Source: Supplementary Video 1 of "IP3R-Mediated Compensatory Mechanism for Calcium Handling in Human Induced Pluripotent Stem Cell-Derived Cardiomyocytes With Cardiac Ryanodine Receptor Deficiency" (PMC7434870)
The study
The authors use CRISPR/Cas9 in human induced pluripotent stem cells (iPSCs) from healthy donors to knock out RYR2, the main calcium release channel of the sarcoplasmic reticulum in adult cardiomyocytes. They direct knockout and control iPSCs towards cardiomyocytes by modulating WNT signalling (CHIR99021, then IWP2) and compare them.

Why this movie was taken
It shows a living culture of knockout line A3 (homozygous one-nucleotide deletion in exon 90, frameshift and premature stop codon) at day 20 of differentiation. Cells are differentiated as monolayers in 12-well plates; day 20 is when they are normally detached and replated. Single panel, transmitted light, with no fluorescent marker; colour and brightness report no molecule. Companion movies show a second knockout line (A5) and the control. No clock or scale bar is visible; frame interval, real duration and magnification are not stated.

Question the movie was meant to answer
What, if any, movement do cultures of this knockout line show at this stage, where in the field, and with what timing?

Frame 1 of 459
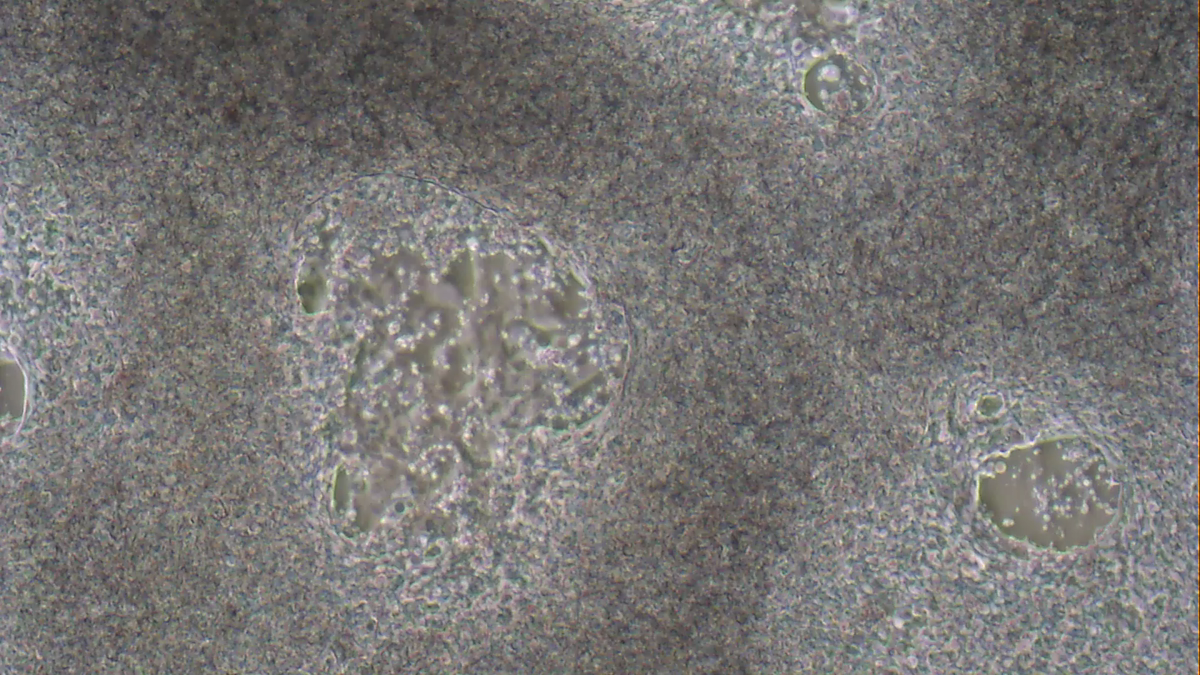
By day 20 of WNT-directed differentiation, these RYR2-knockout iPSCs have built a dense sheet, probably of cardiomyocytes mixed with non-muscle cells, although without a marker the frame cannot identify either. The cells are packed too tightly to outline individually, and the darker bands are probably where the sheet is thicker or multilayered. The sheet is interrupted by smooth-rimmed gaps, as expected where a cohesive layer under tension has pulled open; the large central gap still holds a loose network of cells, and small round bodies in the gaps are probably dead or detached cells.

In a normal cardiomyocyte, an action potential opens L-type calcium channels, and the entering calcium triggers RYR2 to release much more from the sarcoplasmic reticulum; calcium then binds troponin and the sarcomeres shorten. Gap junctions spread the excitation, so a connected sheet can beat together. Line A3 carries a frameshift expected to abolish RYR2, so the question is whether other calcium sources can still drive contraction. Immature iPSC-derived cardiomyocytes are known to rely heavily on calcium entry across the surface membrane, and IP3 receptors may contribute.

One still frame cannot show whether the sheet is resting or contracting. The gap rims and the cells strung across them should reveal any pull.

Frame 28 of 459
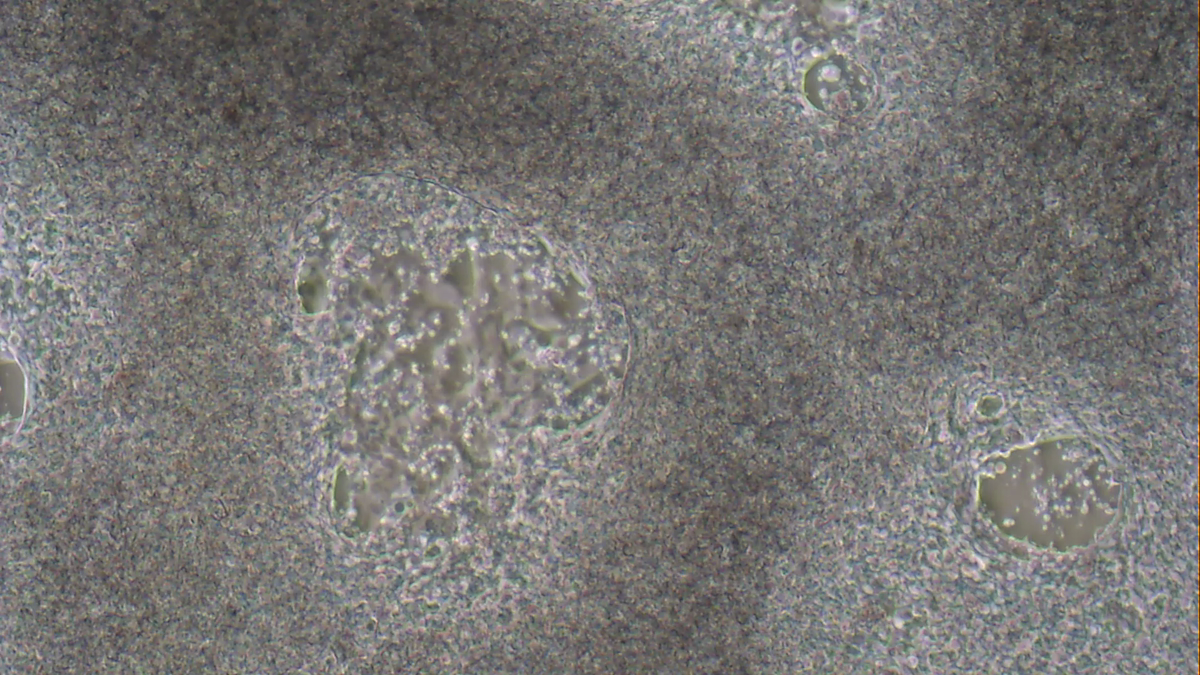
The sheet shows no contraction over this interval, but it is not quite still at first. Across the whole field it settles by a tiny amount until about frame 16, then the gap rims, the cells strung across the large central gap and the small round bodies hold their places to the current frame. The settling is spread through the tissue and fades smoothly, so it is probably the tail of a relaxation from a contraction just before recording began.

The cells are now therefore probably at rest, with cytosolic calcium too low to drive visible shortening. That does not show that losing RYR2 has abolished beating: cardiomyocyte cultures also rest between spontaneous action potentials, and this short stretch, of unknown real duration, could fall within such a pause. The unchanged rims suggest that any steady tension in the sheet is balanced by its attachments for now.

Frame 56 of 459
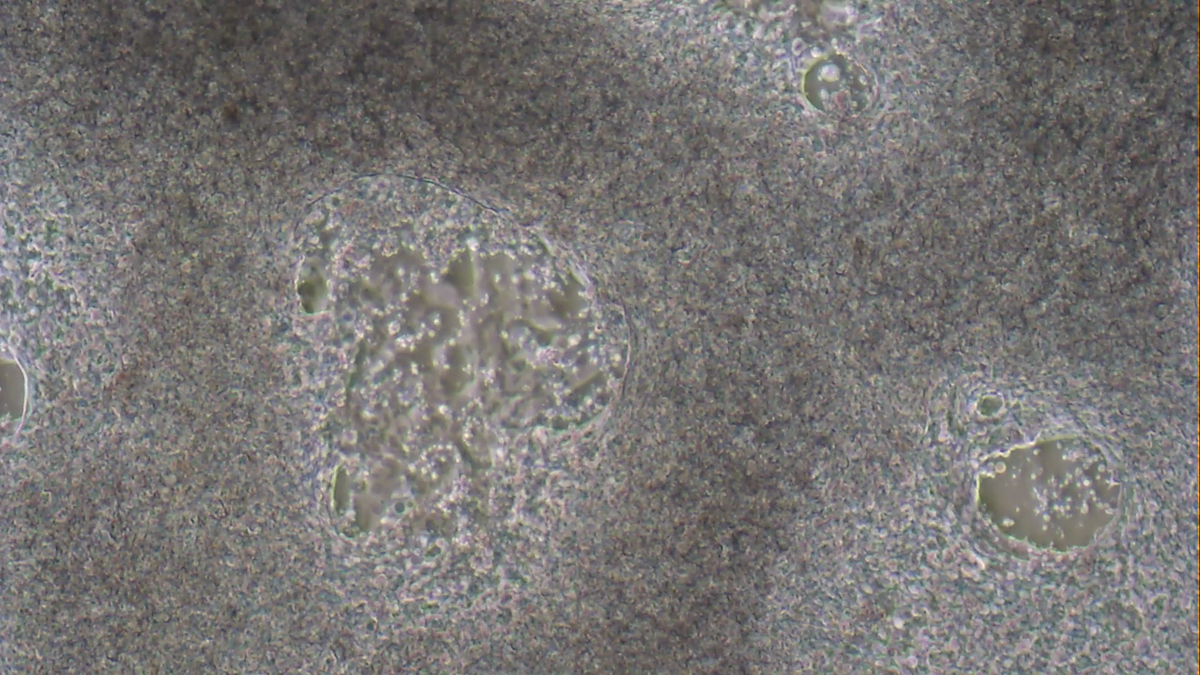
The knockout sheet contracts and almost fully relaxes in this interval, its first complete twitch. The cells rest through about frame 37, then shorten abruptly from frame 38 and reach full shortening by about frame 43. In the dense sheet between the upper gap and the gap with the small opening, these two are drawn toward each other by about 1.5% of their separation. Across the central gap, the tissue between it and the far gap shortens by a similar fraction, starting about two frames later. Both regions let go by about frame 53, and only a slight residual displacement is left at the current frame.

Nearly the whole sheet moves, in different directions in neighbouring regions, so this is muscle pulling on itself rather than drift of the culture. The cells have therefore probably fired an action potential and raised enough calcium to shorten their sarcomeres. If RYR2 is absent as expected, entry through L-type channels, perhaps with IP3-receptor release, is the likely source; no calcium is measured here. The late start on the far side would fit excitation spreading through gap junctions, although tissue mechanics could add to the delay.

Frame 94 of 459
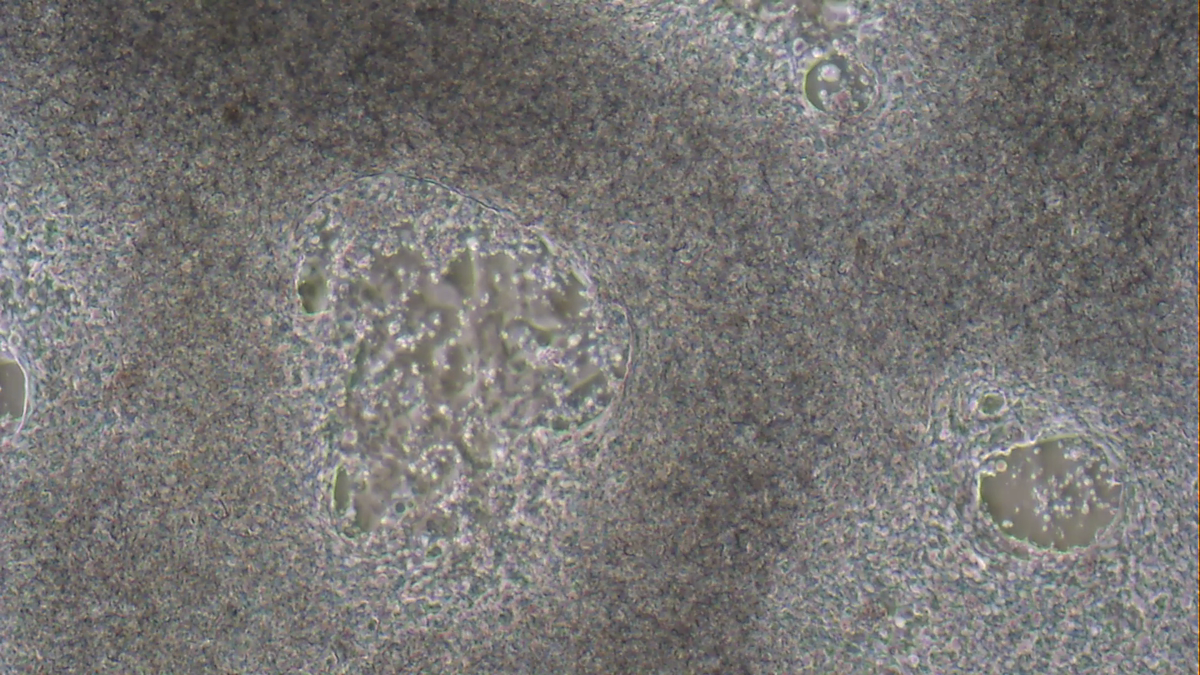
The knockout sheet starts a second contraction. After finishing its relaxation it holds still through about frame 92, then begins to shorten just before the current frame. The central gap's rim facing the dense sheet has moved slightly outward, toward the neighbouring gap, and that gap and the small opening beside it shift slightly the same way. The opposite side of the central gap and the far gap beyond it have scarcely moved yet, so drift of the whole culture is a poor explanation.

The cells in and beyond the dense sheet are therefore probably shortening first and pulling on neighbours that have not yet been activated. Calcium entry through L-type channels, perhaps with IP3-receptor release, is probably reaching the sarcomeres again without RYR2; no calcium is measured here. About 55 frames separate this onset from the first, but two contractions cannot yet establish a rhythm, and this one has still to peak and relax.

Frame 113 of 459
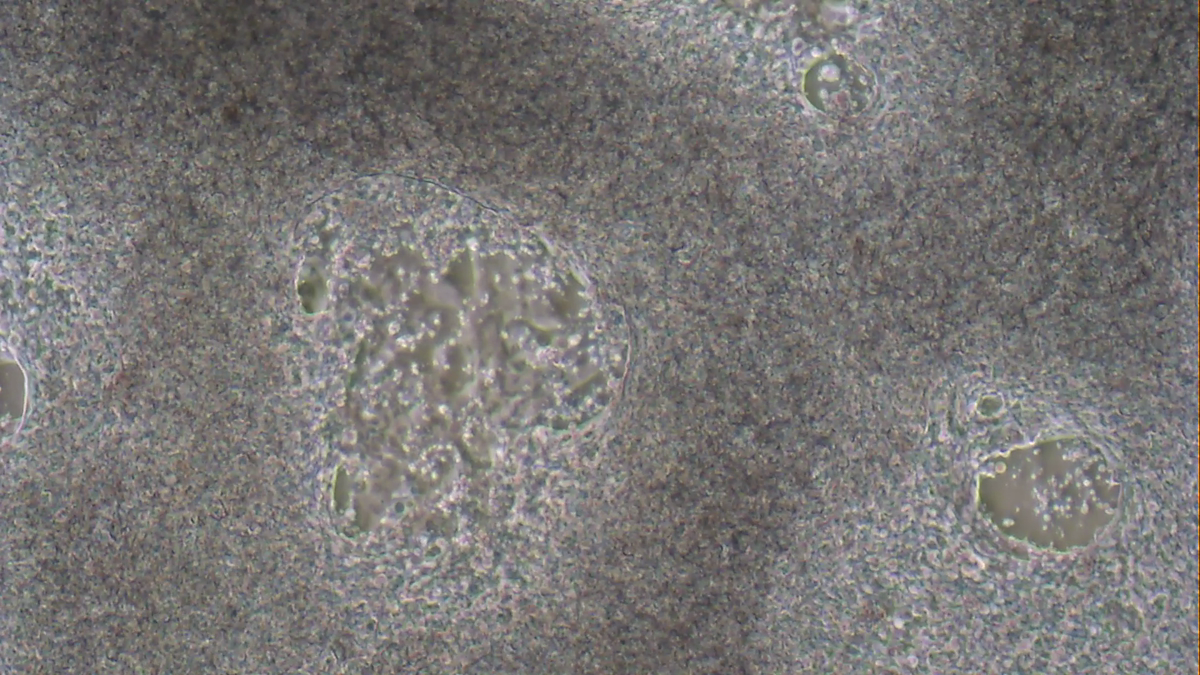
The knockout sheet completes its second twitch. It first shortens further, reaching full contraction around frames 97 to 99, and then lets go, with most of the release done by about frame 108 and little movement afterwards. In the dense sheet, the upper gap and the small opening beside the larger gap come together and slip apart again.

The sheet on the opposite side of the central gap, nearly still in my last note, also shortens: the far gap and the opening at the central gap's edge draw closer from about frame 96 and separate again by about frame 105. It starts about two frames after the dense side, as in the first twitch. The pull is opposed at its two ends, which argues for local shortening rather than drift, and the repeated order fits excitation spreading through gap junctions. Delay added by tissue mechanics is also possible.

Relaxation implies that calcium was cleared, probably by SERCA and sodium-calcium exchange, so the sarcomeres let go.

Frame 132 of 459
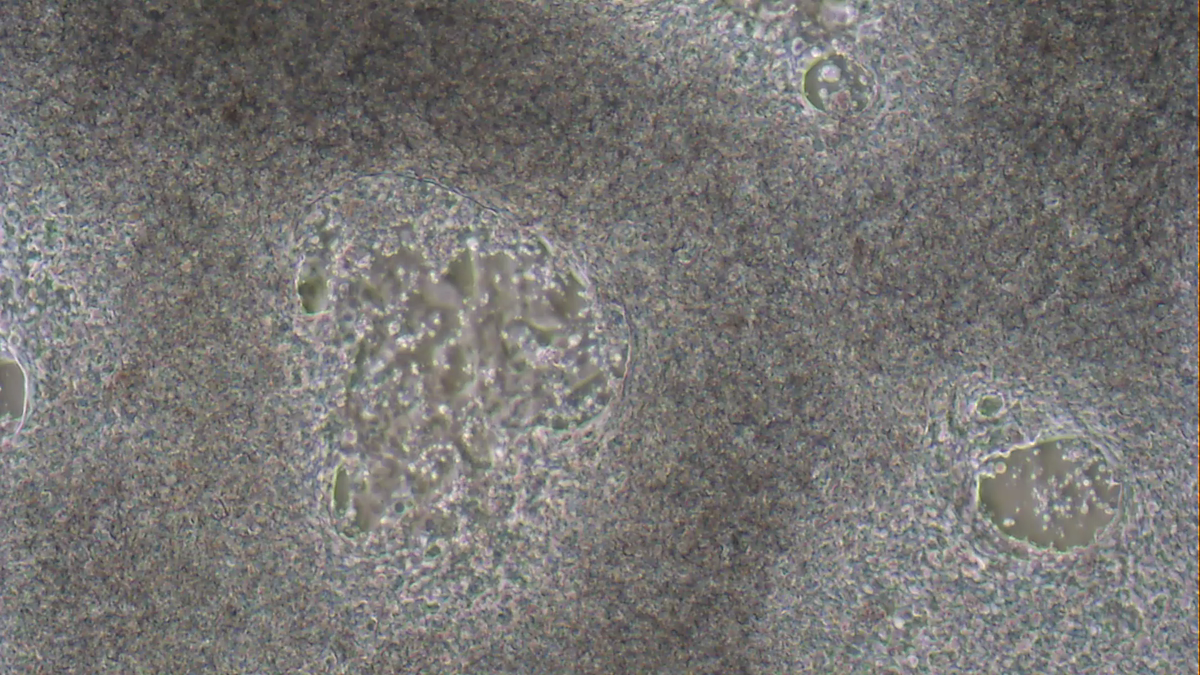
The knockout sheet is at rest again after its second twitch. On both sides of the central gap, the rims and small openings that were pulled and released earlier now hold their positions, apart from a last trace of settling. The edges stay where the twitch left them, which supports full relaxation with no lasting contracture.

The cardiomyocytes are probably between action potentials, with cytosolic calcium low and pacemaker cells depolarizing slowly toward threshold. In normal pacemaking cells, small RYR2 releases help this depolarization by driving inward sodium-calcium exchange current, alongside the HCN "funny" current. Mouse stem-cell-derived cardiomyocytes lacking RYR2 beat more slowly but do not stop (PMC6042741), so a long pause would fit the knockout. The control culture is needed to say whether this pause is long. If the 55-frame spacing of the two onsets holds, the sheet should fire again near frame 148.

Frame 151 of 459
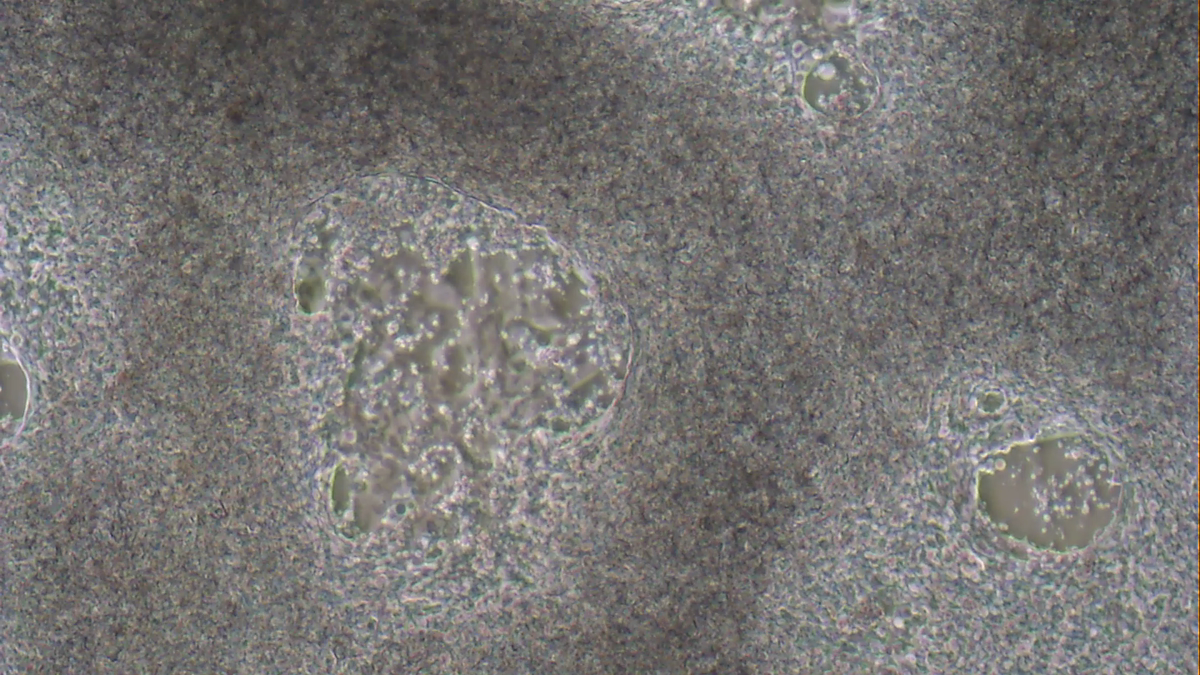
The knockout sheet begins a third contraction. It holds still through about frame 146, starts to move by frame 148, and is close to full shortening at the current frame. The dense sheet lying between two of the smaller gaps draws them toward each other, the small opening beside one gap moving farthest. On the opposite side of the central gap, the far gap and the opening at the central rim also come closer together. These opposed pulls point to local shortening in both regions rather than drift.

The cells have therefore probably fired again, with enough calcium reaching the sarcomeres despite the expected loss of RYR2. The dense side moves first and the far side follows within one or two frames, the same order as in the earlier twitches. That favours one trigger spreading through the sheet over independent pacemakers.

About 55 frames again separate this onset from the last, so the beating is starting to look regular. Relaxation is still to be seen.

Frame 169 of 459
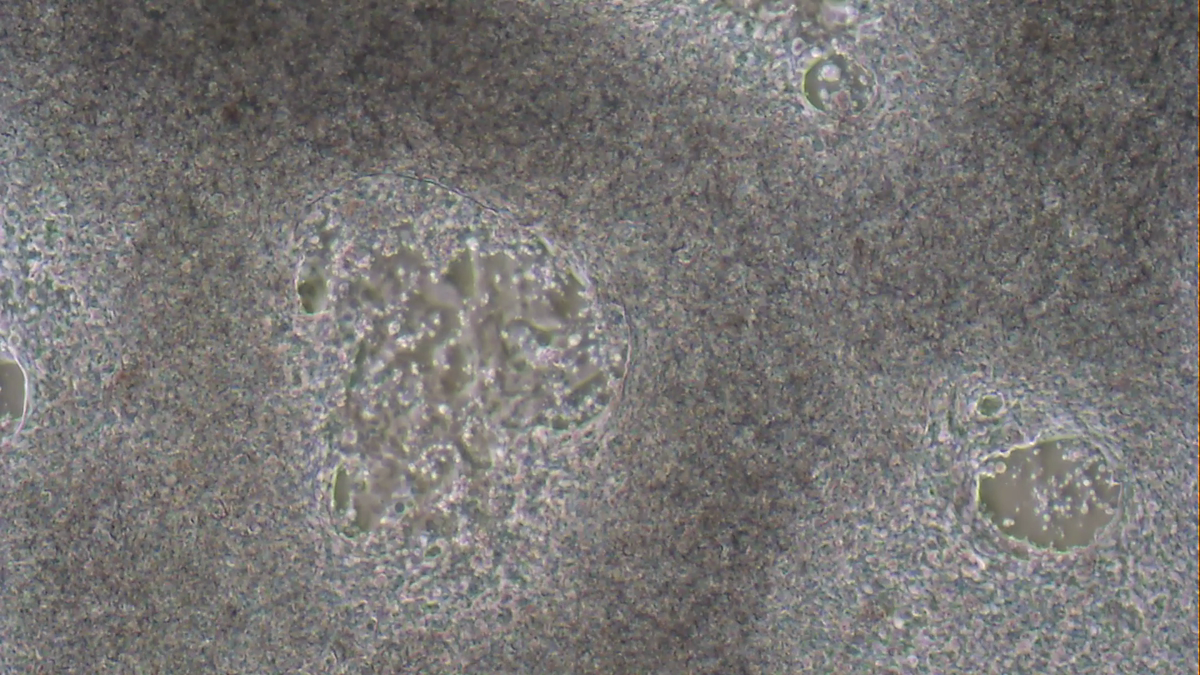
The knockout sheet relaxes, completing a third twitch. Between the far gap and the central gap, the tissue is fully shortened around frame 153, has let go by about half at frame 157, and lets the facing rim of the far gap and the small opening at the central rim return almost to their resting separation by about frame 160. Across the central gap, the small opening and its larger neighbour also return, with most of their release done by about frame 163 and only slight settling up to the current frame.

The same regions have now shortened and released three times, so this is repeated beating rather than an isolated jerk. Cytosolic calcium has probably fallen again through SERCA and sodium-calcium exchange. That both regions let go argues against sustained calcium overload, and without RYR2, calcium entry through the surface membrane probably supplies much of each beat. The far side starts later but releases slightly earlier than the dense side, so its cells may shorten for less time or be pulled back sooner by their neighbours.

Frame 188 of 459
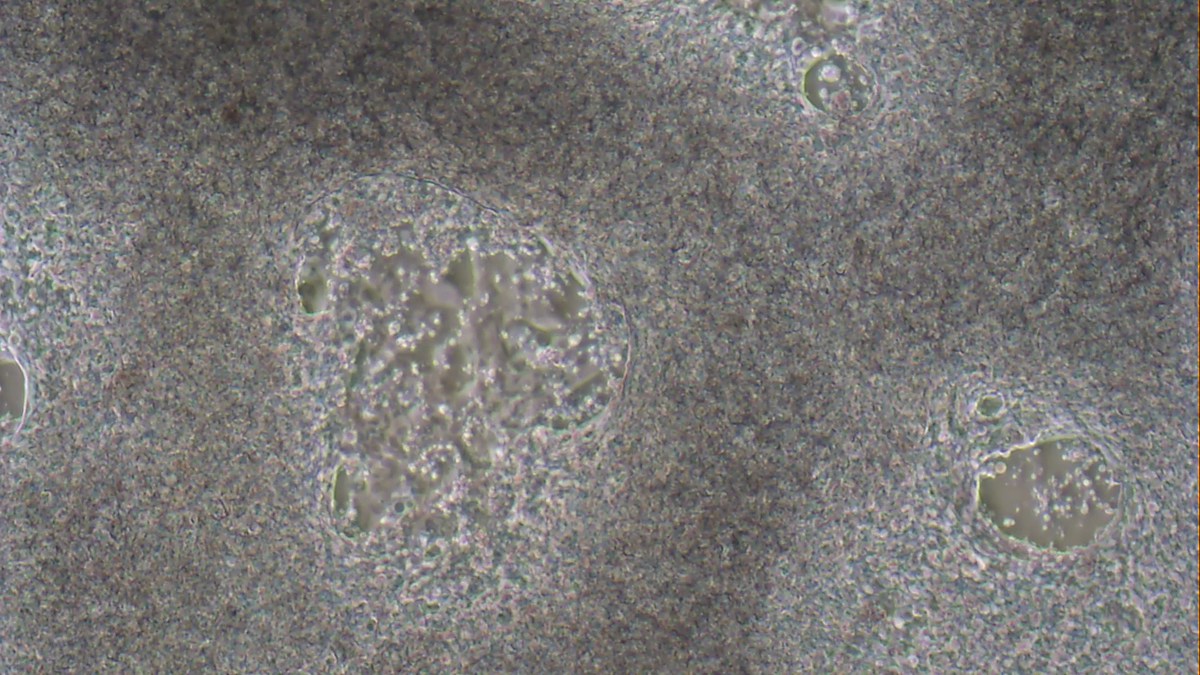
The knockout sheet is resting again after its third twitch. Through this interval, the facing rim of the far gap and the small opening at the central gap's rim keep the same separation. The neighbouring gap across the central one, with its small opening, also stays put, so both beating regions have relaxed and neither has fired visibly on its own.

No smaller after-contraction follows the twitch. In other cardiomyocytes, such after-contractions often come from spontaneous calcium release through RYR2 when the store is overloaded, so their absence fits a sheet lacking that channel. It is weak evidence, because many healthy cells also rest quietly between beats.

The cells are probably drifting slowly back toward threshold, driven mainly by surface-membrane currents. If the 55-frame spacing of the first three onsets holds, the next contraction should begin near frame 203.

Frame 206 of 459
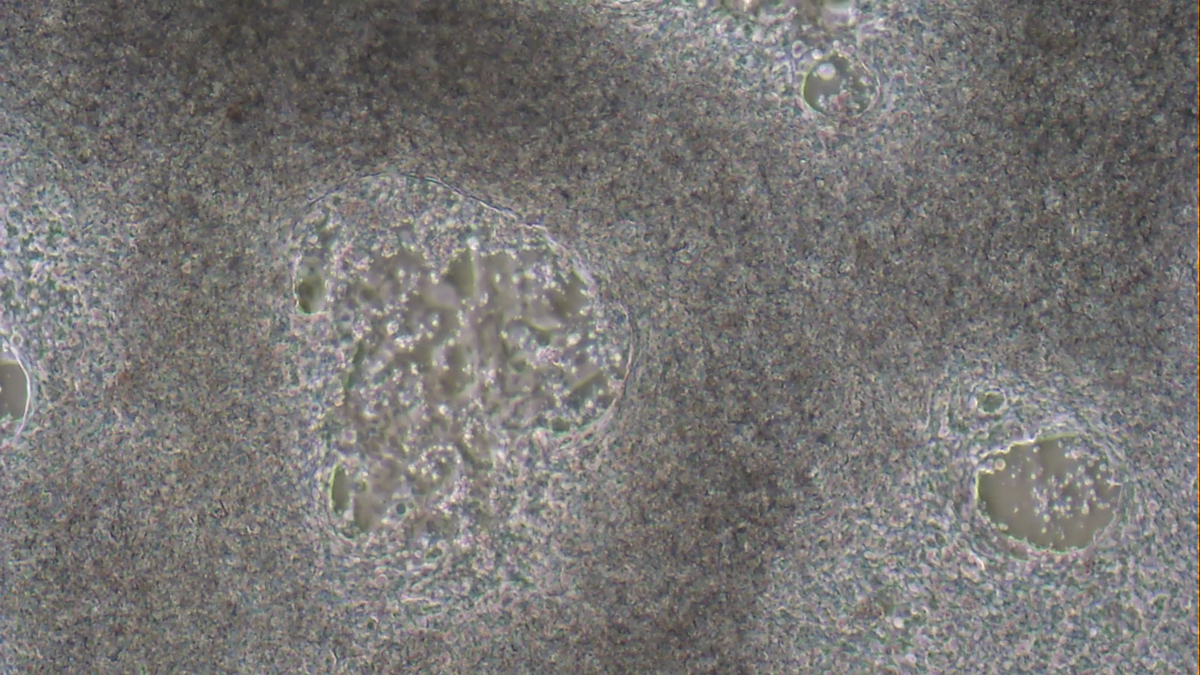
The knockout sheet starts a fourth contraction, when the earlier spacing predicted it. The dense sheet begins to move at about frame 203 and is close to full shortening by the current frame: it draws the upper gap and the gap with the small opening slightly together, and pulls the central gap's facing rim outward. Across the central gap, the far gap and the opening at the central rim still hold their places at frame 203 and approach each other a frame or two later. The repeated order favours electrical coupling, with excitation arriving from the dense side, over independent pacemakers.

The three onset intervals are each about 55 frames, so the beats look regular. A pacemaker therefore seems to keep time without RYR2 release, probably through surface-membrane currents such as HCN and calcium currents. With no time scale, the frames cannot show whether the rate is slow, and relaxation is still to come.

